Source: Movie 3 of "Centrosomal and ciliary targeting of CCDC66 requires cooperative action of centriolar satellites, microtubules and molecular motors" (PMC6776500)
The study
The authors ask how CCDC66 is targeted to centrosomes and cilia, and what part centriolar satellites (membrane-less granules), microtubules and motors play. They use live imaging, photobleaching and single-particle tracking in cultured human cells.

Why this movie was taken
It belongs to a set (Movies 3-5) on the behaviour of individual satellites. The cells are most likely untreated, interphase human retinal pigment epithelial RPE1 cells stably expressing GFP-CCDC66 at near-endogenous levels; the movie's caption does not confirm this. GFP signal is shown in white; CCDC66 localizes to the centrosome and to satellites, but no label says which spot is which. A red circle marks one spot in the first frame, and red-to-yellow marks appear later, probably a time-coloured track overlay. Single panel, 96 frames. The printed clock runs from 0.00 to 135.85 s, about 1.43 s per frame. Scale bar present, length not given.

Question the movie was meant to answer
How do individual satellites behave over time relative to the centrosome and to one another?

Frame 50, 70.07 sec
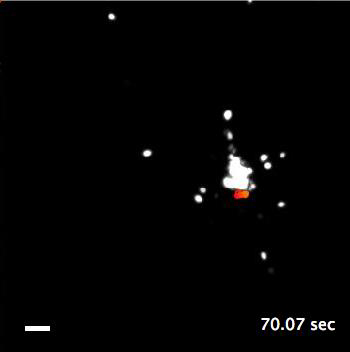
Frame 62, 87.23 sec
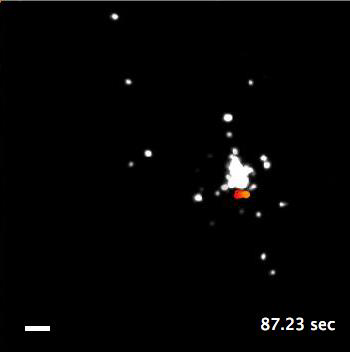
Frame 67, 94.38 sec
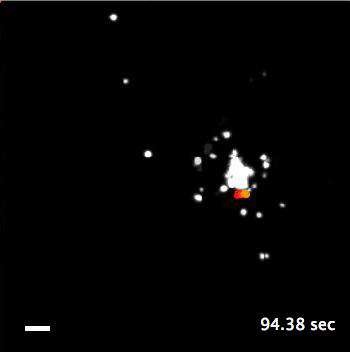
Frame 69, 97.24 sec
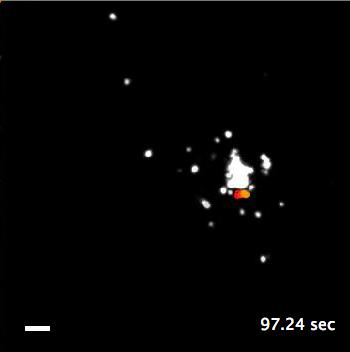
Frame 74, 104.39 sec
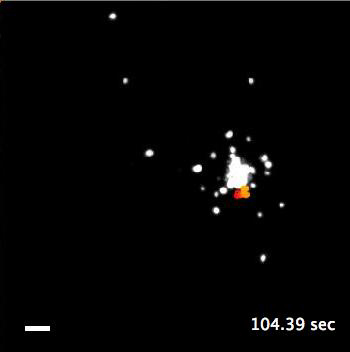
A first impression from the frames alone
Satellite moves cluster in a burst at about 84-99 s. Seen: within about 15 s, the distant upper satellite changes place (84-87 s), the mass's side lobe draws back (87 s), the outermost row satellite escapes (91.5-95.8 s), the outer member of the peripheral pair appears to jump against the inner one (by 94.38 s), the bright satellite leaves its companion (95.8-98.7 s), and the tracked satellite turns inward (98.67 s). Longer stretches elsewhere hold few such moves, although 40-47 s has a smaller cluster of three. The directions differ, so whole-field drift does not explain it. Inference: a shared trigger could release many satellites at once, such as microtubule rearrangement, a brief signal or a mechanical disturbance of the cytoplasm. Chance clustering remains possible with so few events.

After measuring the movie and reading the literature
Two satellites jump together, not a general burst
In one cell, 2 of 8 bright protein granules near the centrosome slide the same way around it within about ten seconds, while the other 6 stay put, so the suspected wave of movement across many granules is not supported.

Untested first: nothing in this movie reports microtubules, motors or calcium, so no cause can be shown. Timing could be tested in only one other movie.

Centriolar satellites in this GFP-CCDC66 cell mostly jiggle in place. The first reader saw six change behaviour at about 84-99 s and suggested a shared trigger. Two of the six are clear moves. Satellite A leaves the upper row over frames 64-68 at up to 1.28 um/s and stops where a dim spot had flickered. Satellite B starts at frame 68 and settles about 1.3 um away. The tracked satellite's turn at frame 70 is visible only as the authors' overlay; it belongs to the centrosome fusion that the movie was made to show. The peripheral pair is ambiguous: a jump, or two spots trading focus. The upper satellite is best read as separate flickering spots, two of them lit together at times, and the side lobe merely alternates.

A comparison without any linking is the simplest test of a general burst. Of eight bright sites, two moved across the episode and six stayed within about 2 px.

Step clustering gave p = 0.068 at one threshold and above 0.8 at two others. Several counted steps were A split between tracks, or identity switches. Other settings gave p from 0.000 to 1.0. Brightness-gated linking that can follow A and B gave 0.21 and 0.46. Movie 4 shows no cluster.

Against this reading: three of four events within six frames has p = 0.042, with the window chosen afterwards; the best window usually begins near frame 60; and the test has only moderate power, since injected bursts gave p of 0.01-0.14. Two of three bright jumps within four frames is expected 24% of the time.

A technical jump is unlikely: registration steps stay under half a pixel and no frames repeat.

Ordinary intermittent transport is the best explanation. The source paper reports fast microtubule-dependent runs in a minority of satellites, with fusion and splitting. Its Fig. S7a appears to include A in mid-run, unmarked. Another group saw rapid step-wise moves and warned about focal-plane changes.

What remains is one pair: A and B end on the same arc, run in the same sense, and B starts in the frame A arrives. Local coupling is possible, but one pair cannot establish it.

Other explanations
1. Local coupling of A and B only (shared microtubule, moving bundle, push). For: both end at radius 2.5-2.7 um, same sense; B starts in the frame A arrives (68), about 1.8 um further along. Against: one pair in one cell, no microtubule label, no counterpart in Movie 4. About 0.12.
2. Cell-wide trigger (signal, microtubule rearrangement). For: excess of raw steps (7 against 2.8) and p = 0.042 for three of four events. Against: only 2 of 8 bright sites move, and most extra steps are swaps or flicker. About 0.06.
3. Stage, focus or splice disturbance. For: slight brightening after frame 66, more spots detected from frame 71. Against: registration steps at most 0.40 px, no duplicates, moves last several frames and are local. About 0.07 as a contributor.
4. A and B are themselves focus flicker. Against: each is seen at several intermediate positions at similar brightness. About 0.03.

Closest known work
Nearest: PMC6776500 (source, opened): same intermittent microtubule-dependent runs with pauses, and fusion and splitting. What is left as new: only that two runs in one cell were close in time and ran the same way; this is unexplained but not shown to exceed chance.
PMC6070812 (opened by passages): GFP-CEP131 satellites in U2OS show local exploration and rapid step-wise translocation, probably microtubule-based; warns that apparent formation and dissolution may be focal-plane movement, as at the upper sites here. The passages read do not analyse synchrony.
PMC8774281 (opened by passages): detects lysosomes co-moving with nanoparticle cargo; bursts belong to one particle.
PMC9307276 (opened by passages): PCM self-clustering; no individual satellite timing in the passages read.
PMC7759381 (abstract opening only): collective organelle co-movement with microtubules in frog egg extract, a very different system.
I found no paper on synchronous satellite release; the searches covered only openly licensed titles and abstracts.

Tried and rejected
- Whole-field drift, stage jump, splice: registration small, no duplicates.
- Focus jump: total light nearly steady, slight rise only.
- Low p at long link distances and for the 5000-unit filter at 6 px (p = 0.03): not trusted, because the event lists contain swaps of 20-42 px.
- Brightness-gated linking at 16 px reach (p = 1.0): not counted, because it fails to find A and B.
- First tracking included scale bar and clock; repeated with the bottom masked.
- Steps at the start of Movie 4 are linking errors; raw positions in frames 1-6 are steady.
- A check gave no output and was rerun in a faster form.

